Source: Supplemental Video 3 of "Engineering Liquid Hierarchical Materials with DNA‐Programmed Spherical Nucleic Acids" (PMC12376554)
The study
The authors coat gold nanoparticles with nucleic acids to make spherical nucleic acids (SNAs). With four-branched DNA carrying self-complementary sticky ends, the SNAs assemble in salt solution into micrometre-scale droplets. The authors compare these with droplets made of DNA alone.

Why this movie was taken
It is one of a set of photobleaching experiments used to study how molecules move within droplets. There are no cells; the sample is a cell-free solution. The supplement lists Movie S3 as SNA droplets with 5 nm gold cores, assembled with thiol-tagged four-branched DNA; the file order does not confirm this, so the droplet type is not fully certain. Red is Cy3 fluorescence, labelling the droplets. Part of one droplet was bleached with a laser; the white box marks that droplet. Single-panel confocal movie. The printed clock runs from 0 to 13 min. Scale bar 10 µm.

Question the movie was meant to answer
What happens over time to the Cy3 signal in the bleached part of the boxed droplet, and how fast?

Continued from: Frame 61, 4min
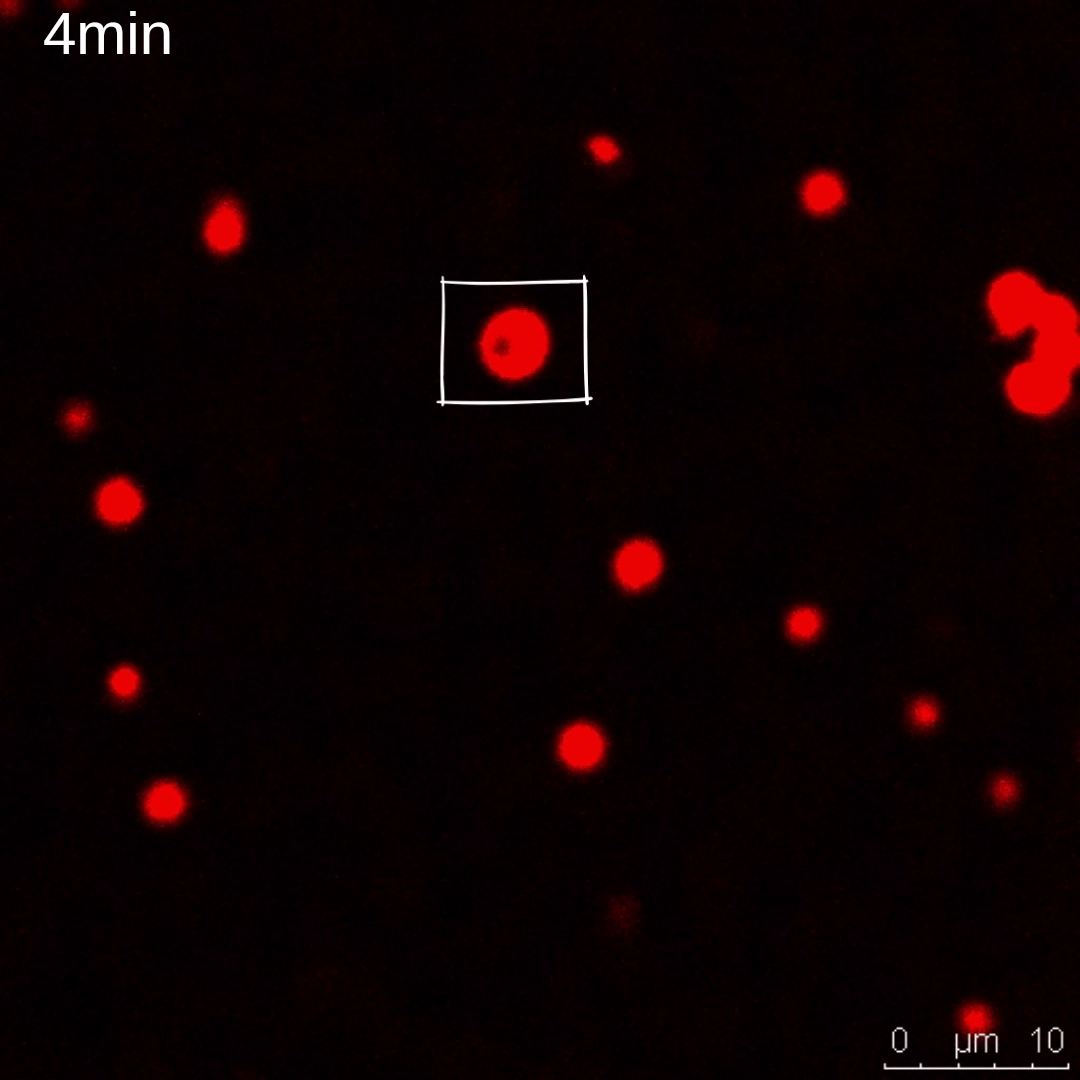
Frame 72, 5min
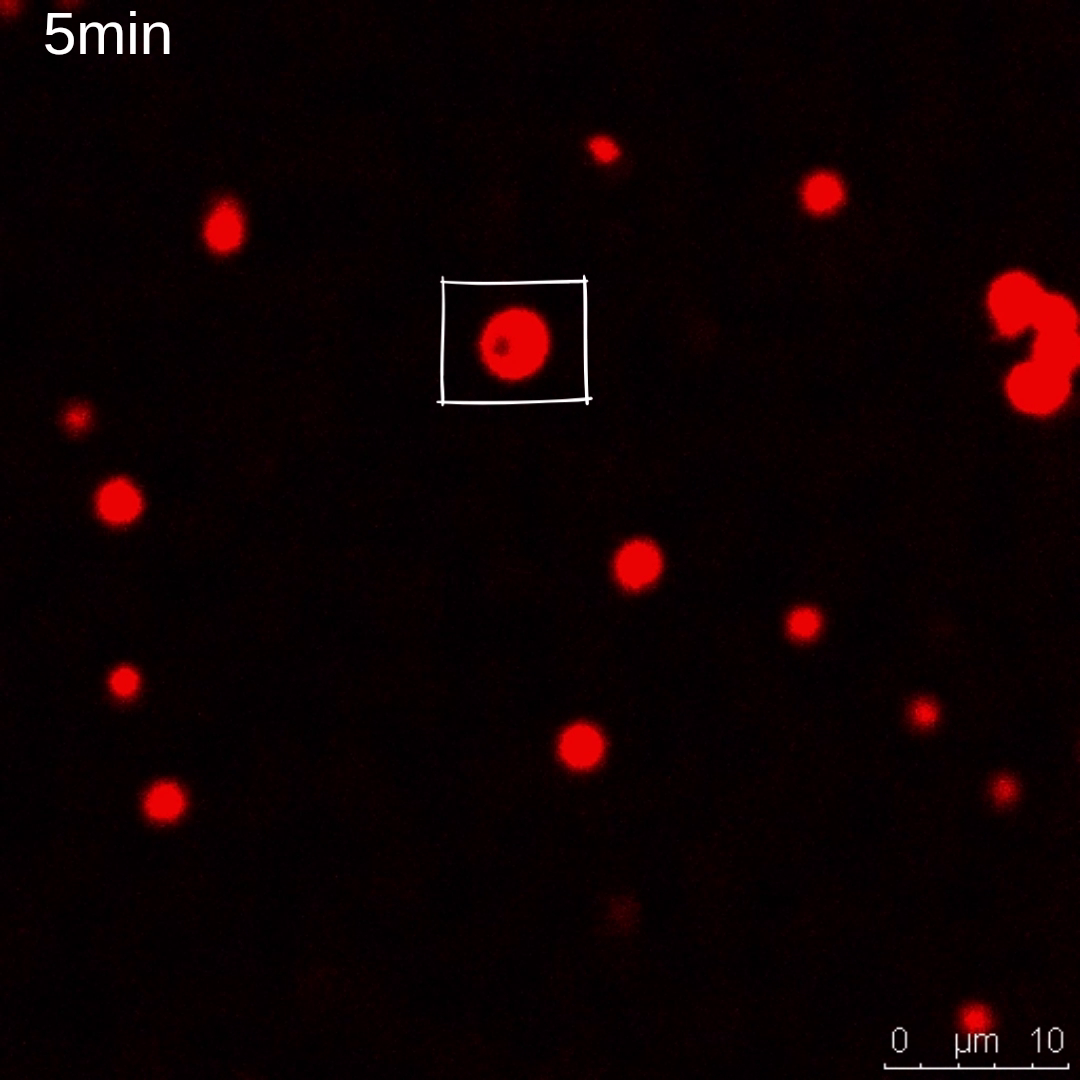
This interval cannot test mixing in the DNA network. At 5 min the boxed droplet shows the same off-centre, partly dark hole, but every other droplet also keeps its exact position and outline, including the faint smudges that are presumably droplets out of focus. Droplets stuck to the glass should stay put, but any still suspended should wander micrometres in a minute. The clock has advanced over the same scan, so the stillness is no sign of arrest, and neither the diffusion limit nor the possible immobile fraction changes.

For the same reason, the elongated droplet's unchanged shape does not separate a close pair from motion blur, and the touching droplets' unchanged necks say nothing new about fusion.

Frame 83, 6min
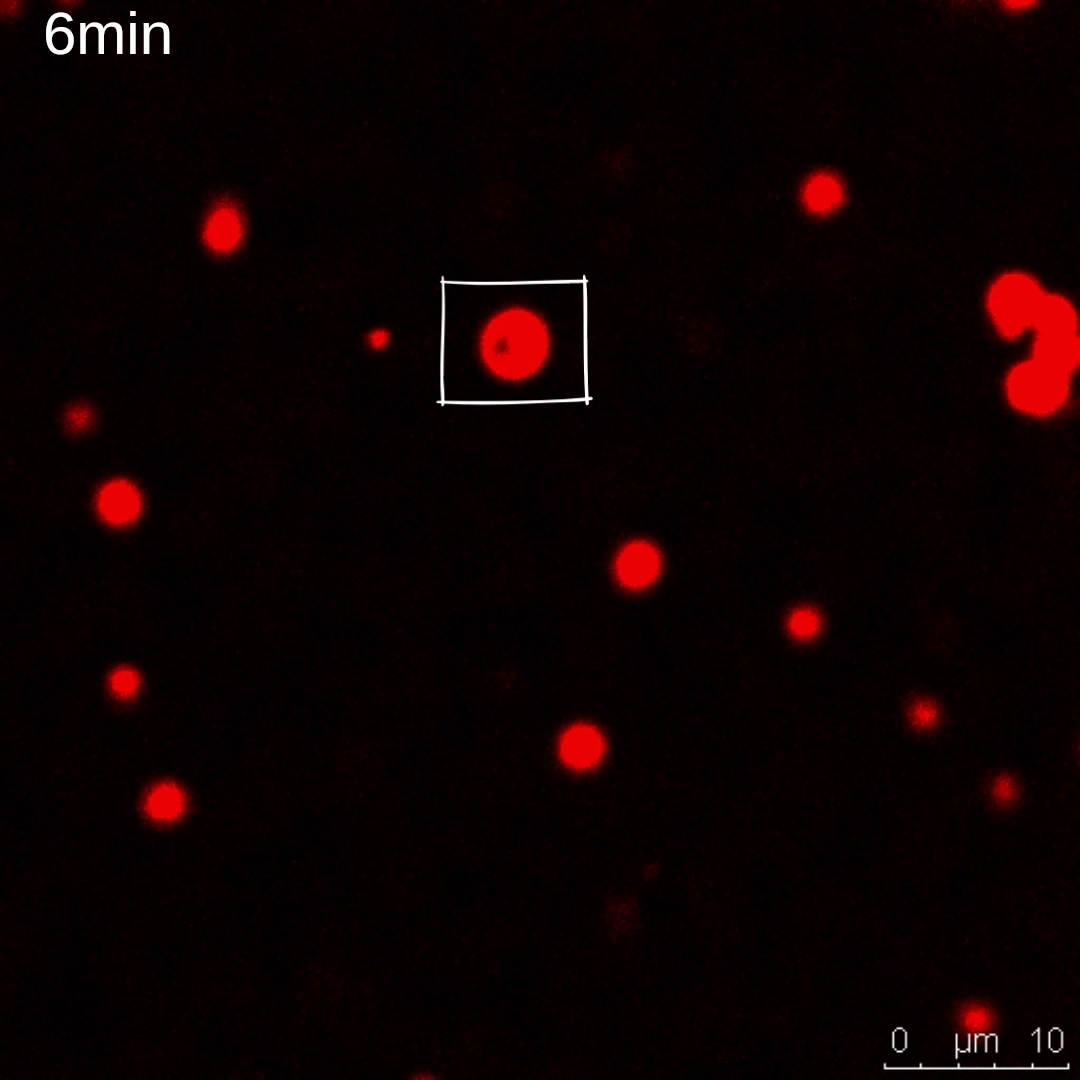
The DNA network in the boxed droplet is still exchanging slowly. The off-centre hole now has a smaller dark core, about 0.7 µm wide at half depth, within a lighter surround, and the signal there has risen from about 67% to 72% of the surrounding level. That fits Cy3-DNA working inward by sticky-end exchange. The simple diffusion estimate stays near 0.0003 µm²/s, and an immobile fraction remains possible.

This interval does contain a new scan. The small elongated droplet above the boxed one has gone, leaving at most a faint smudge nearby, and a droplet about 1 µm wide has appeared beside the box. The lost droplet was therefore not firmly attached, so motion blur could explain its elongation; whether it became the new one cannot be told. At the field edge beyond the touching group, part of a bright new body has also come into view.

Most other droplets, including several dim ones, stay put, so those dim ones are probably held on the glass with their centres below focus. The touching droplets remain unfused.

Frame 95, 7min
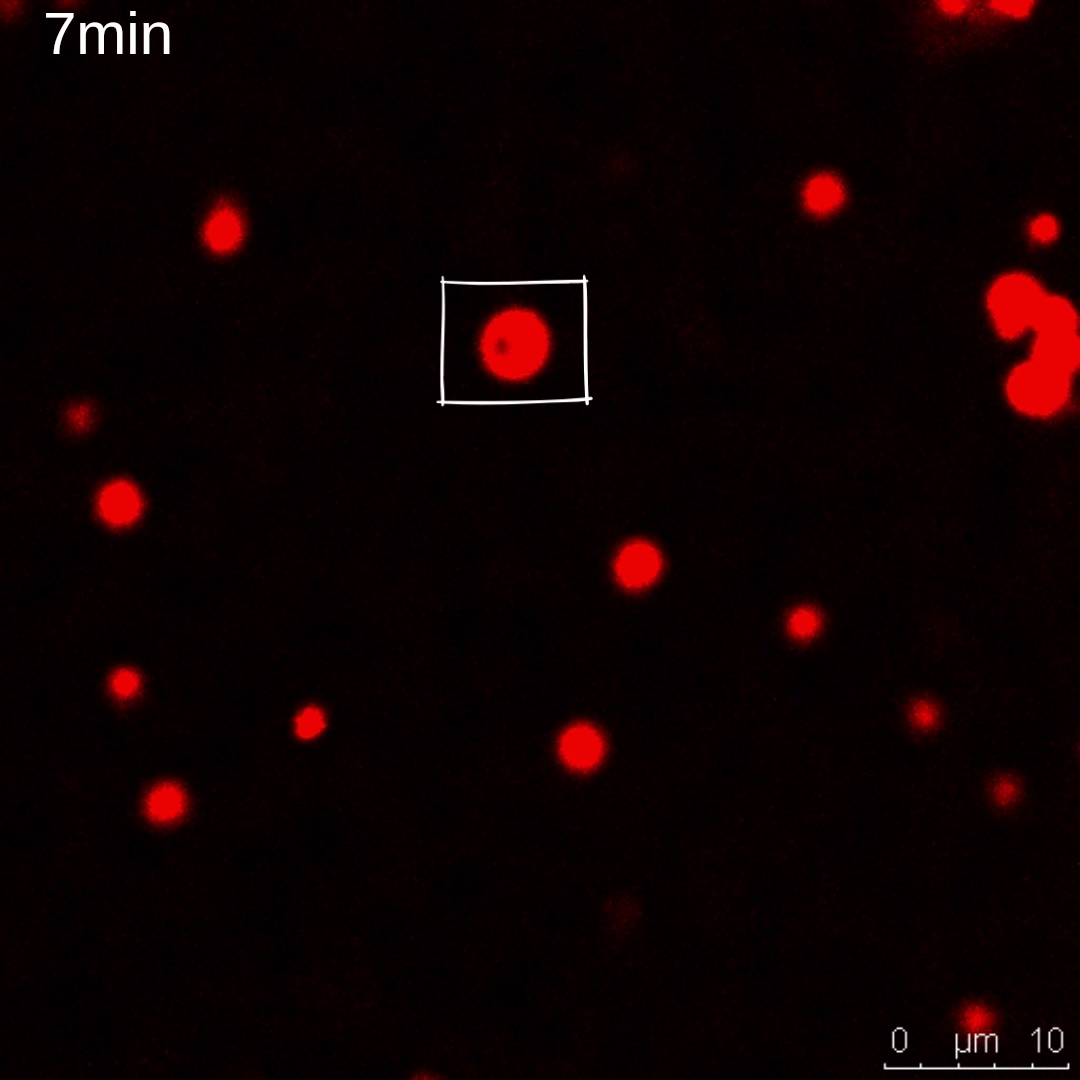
Label is still seeping into the bleached spot of the boxed droplet. The off-centre spot is now a rounder, lighter patch with a dark centre about 0.7 µm wide, at about 76% of the surrounding signal against 72% before. This continues the lightening and narrowing since 0 min, so slow recovery looks more likely than arrest. Cy3-DNA trading sticky-end partners from the rim inward would produce it. If about half has refilled, simple diffusion gives roughly 0.0002 µm²/s; display saturation prevents a real measurement.

Droplets in solution remain mobile. The small one beside the box has gone, and two of about 1.6–1.7 µm have appeared, one near the touching group and one far from the box. At the field edge, the newcomer now shows as two bright bodies joined by haze, with a broad dim skirt: probably a large cluster of droplets, mostly out of focus, that has drifted or settled into place. Such clusters suggest that SNA droplets can stick together without becoming one sphere. The touching group remains unfused.

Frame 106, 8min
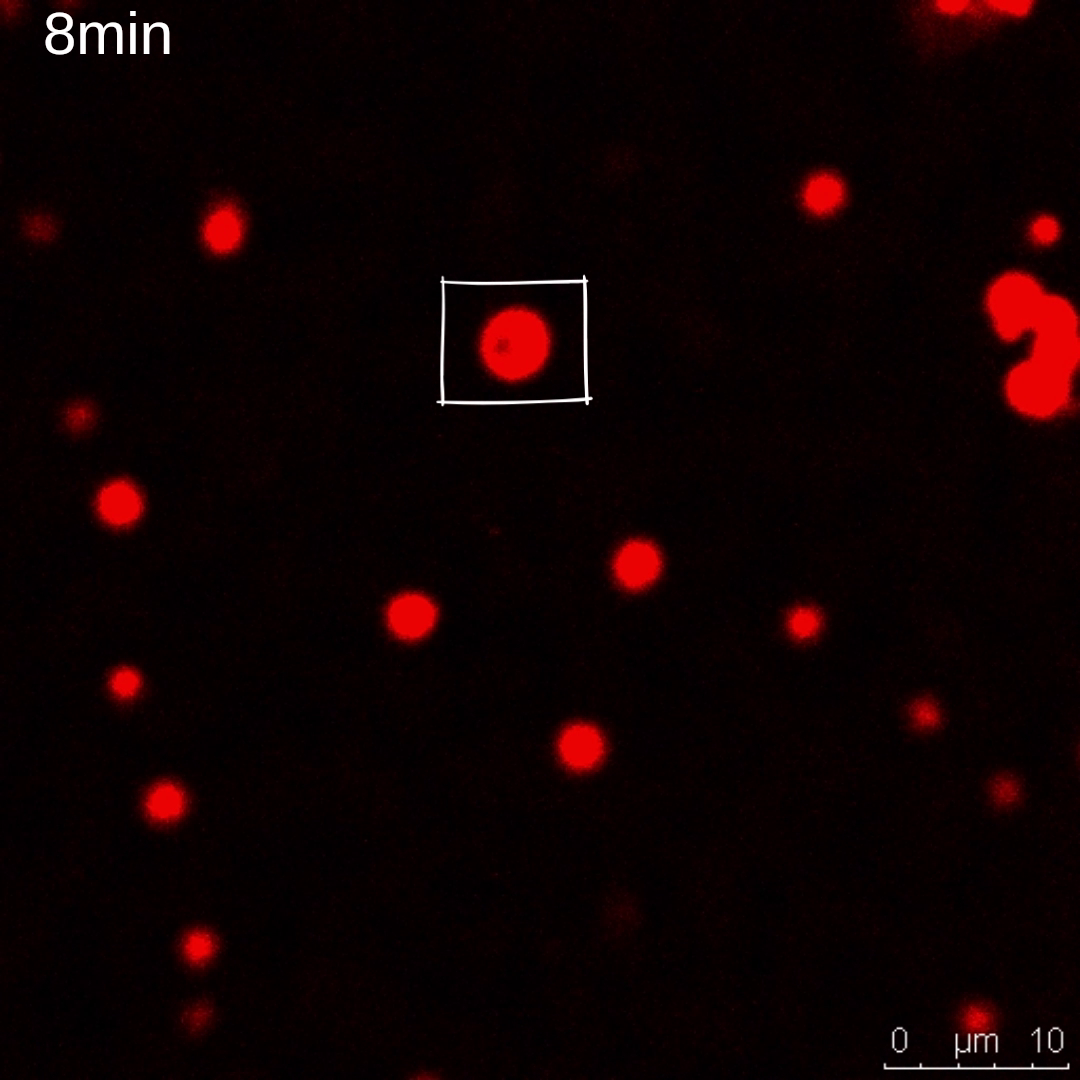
Label is still creeping into the bleached spot of the boxed droplet. The remnant is fainter at 8 min, a slightly shaded patch under 1 µm wide in the same off-centre place, with its signal up from about 76% to 81% of the surrounding level. This continues the lightening since 0 min. Several small droplets at the glass have dimmed, so focus is probably drifting a little and may contribute, but the recovery began while the boxed droplet's edge was unchanged in sharpness. Slow sticky-end exchange over minutes fits better than full arrest. The lasting trace could be unfinished exchange or a small immobile fraction, and Cy3 alone cannot show whether the gold cores move along with the DNA.

The small, irregular droplet seen at 7 min has left, so it was not anchored. A round one about 2.7 µm wide and a smaller one, plus two dim ones, appear in a single scan. The large one is probably a different droplet settling from solution, since slow network exchange makes such rapid growth unlikely. The touching droplets remain unfused.

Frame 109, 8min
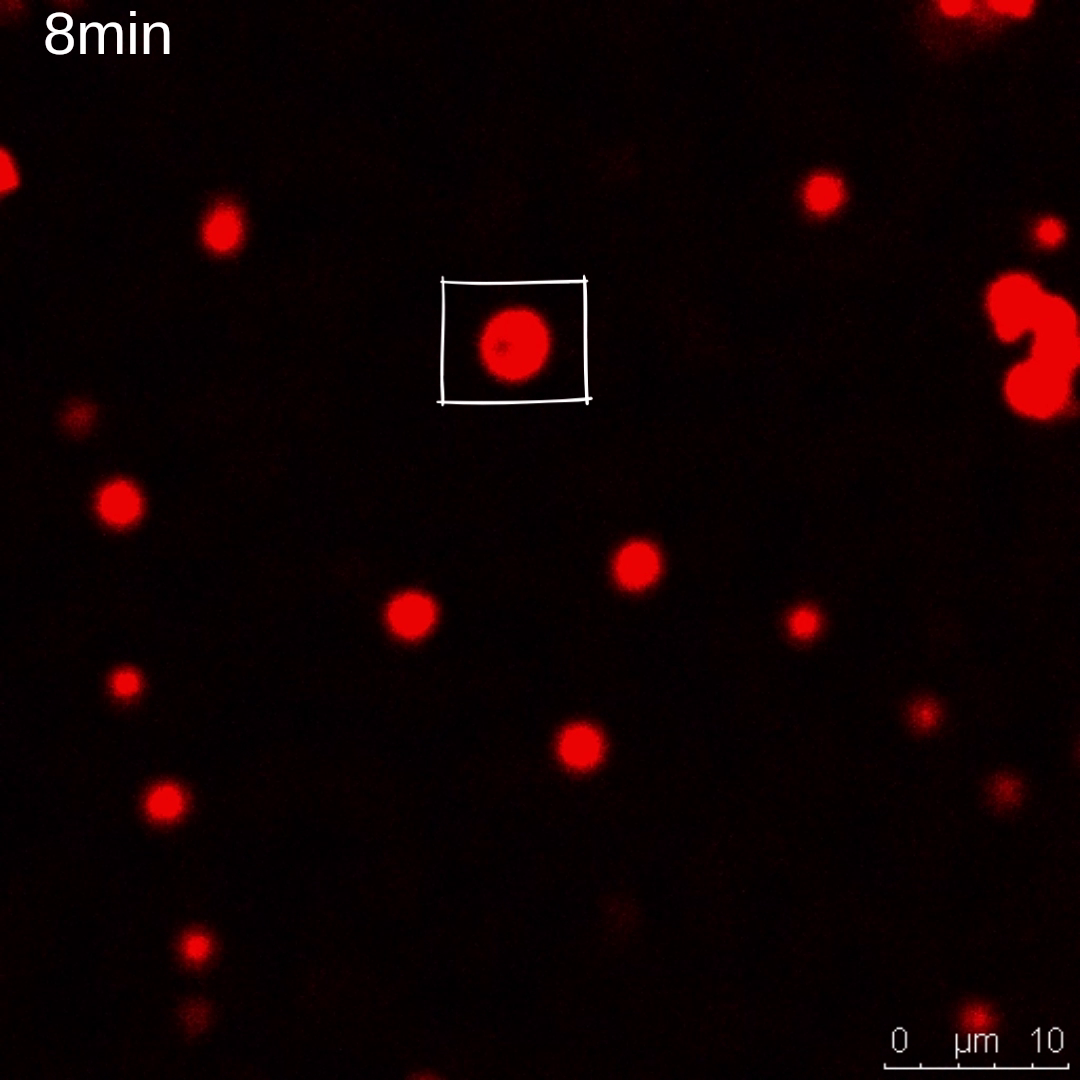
The DNA network in the boxed droplet gains only a little more label. The bleached remnant is still a faint, off-centre patch well under 1 µm wide, at about 84% of the surrounding signal against 81% before, a step small enough for slight refocusing to matter. This is a new scan, since other droplets have moved, although the clock still reads 8 min. A shrinking step is what diffusion should give as the deficit runs down; a small fraction that stays crosslinked would also look like this.

Around it, droplets differ in how firmly they are held. A small one beside the touching group has shifted about 0.3 µm, far less than free Brownian motion would allow, which suggests loose tethering to the glass. A dim droplet has left, and a bright one now sits about 4 µm away at the field edge; they could be the same droplet after drifting and settling, or two different ones. So not every dim droplet is fixed to the glass. The touching droplets remain unfused.

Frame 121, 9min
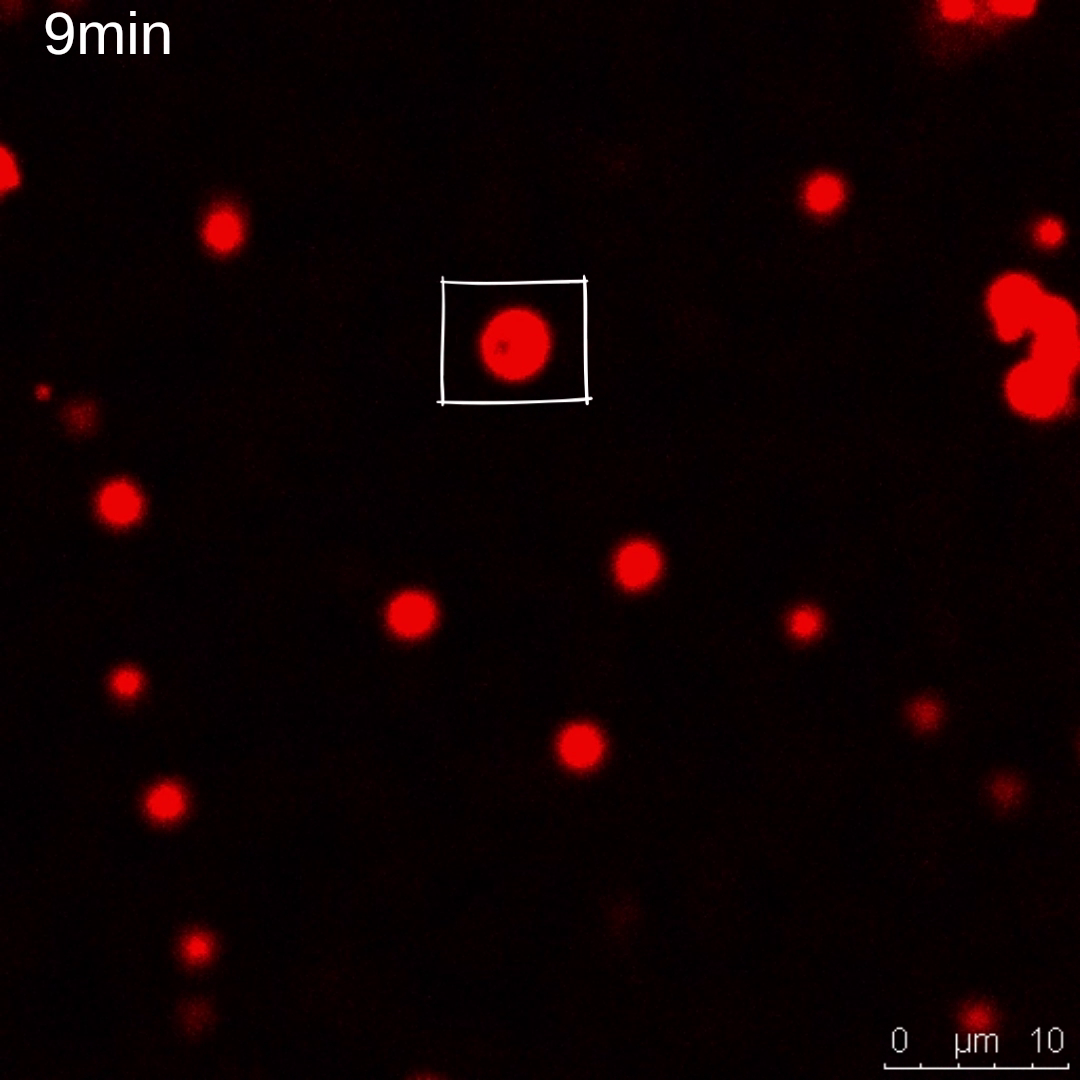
The DNA network in the boxed droplet shows no further mixing in this scan. At 9 min the off-centre remnant is still a small shaded patch, roughly 0.6–0.8 µm wide, well short of the original hole, with its signal unchanged at about 84% of the surrounding level. Recovery since bleaching therefore looks substantial but unfinished. Continued slow sticky-end exchange and a small, permanently crosslinked fraction would look alike over one minute.

The boxed droplet keeps its size. Some small settled droplets have grown dimmer in Cy3, but bright field shows the same ones undiminished in size, so focus drift or loss of fluorescence explains this better than small droplets dissolving to feed large ones. That is consistent with little DNA leaving the dense phase for the dim solution, so the spot is probably being refilled from within its own droplet.

One new droplet, about 0.8 µm wide, appears in a single scan about 2.5 µm from a dim one that stays put. It probably drifted into focus, though at this size recent condensation is harder to exclude. The touching droplets remain unfused.

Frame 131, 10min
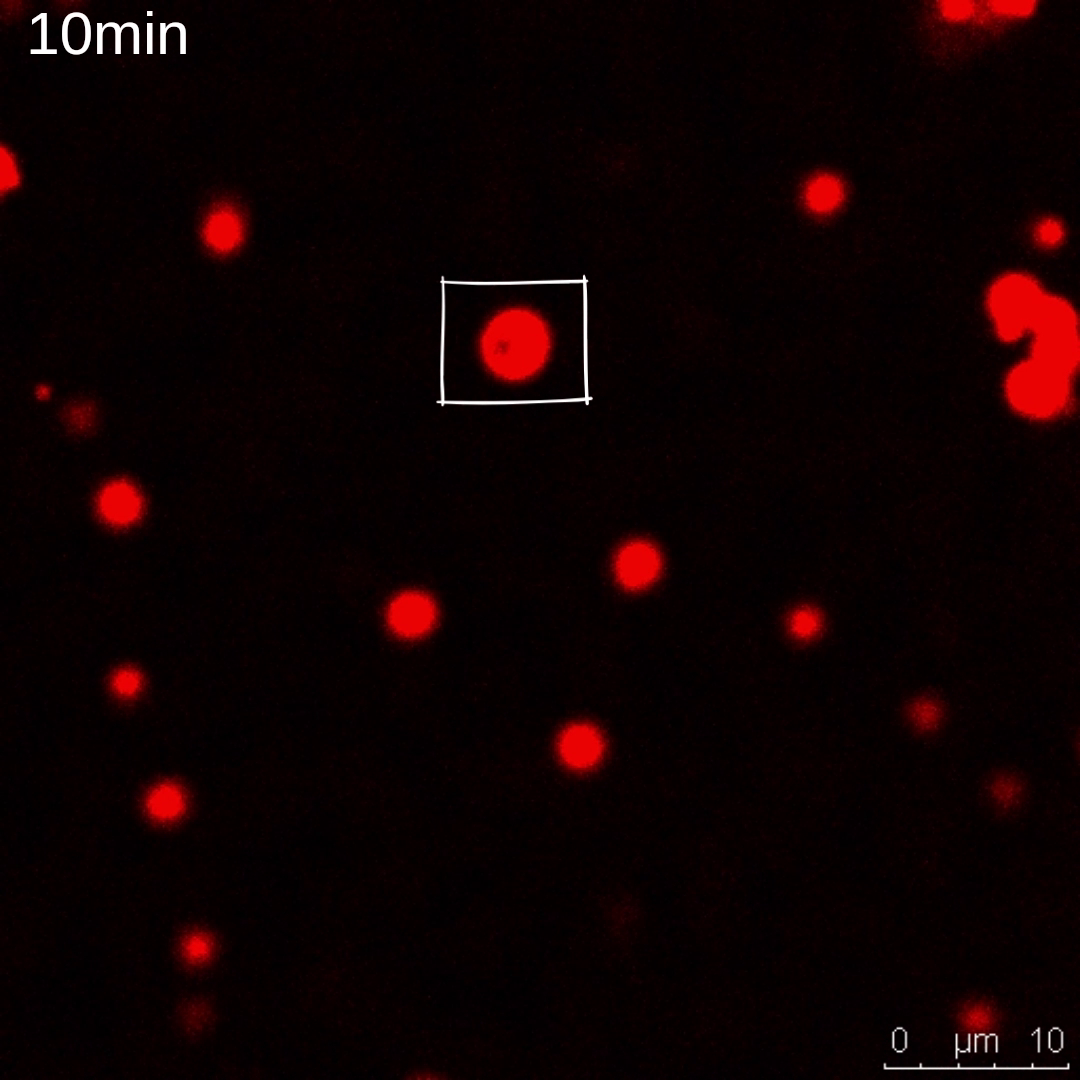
This interval gives no new evidence on mixing in the boxed droplet. At 10 min the off-centre remnant is still a faint shaded patch, at most about 0.8 µm wide, but every other droplet also keeps its position, outline and brightness, including the tiny one that arrived at 9 min. A free droplet that small should wander several micrometres in a minute; its stillness here reflects the clock advancing over the same scan, as at 5 min. The unchanged patch is therefore no sign of a plateau. Slow sticky-end exchange and a small, permanently crosslinked fraction remain equally possible, and the rate is not revised. The touching droplets' unchanged necks add nothing new about fusion for the same reason.

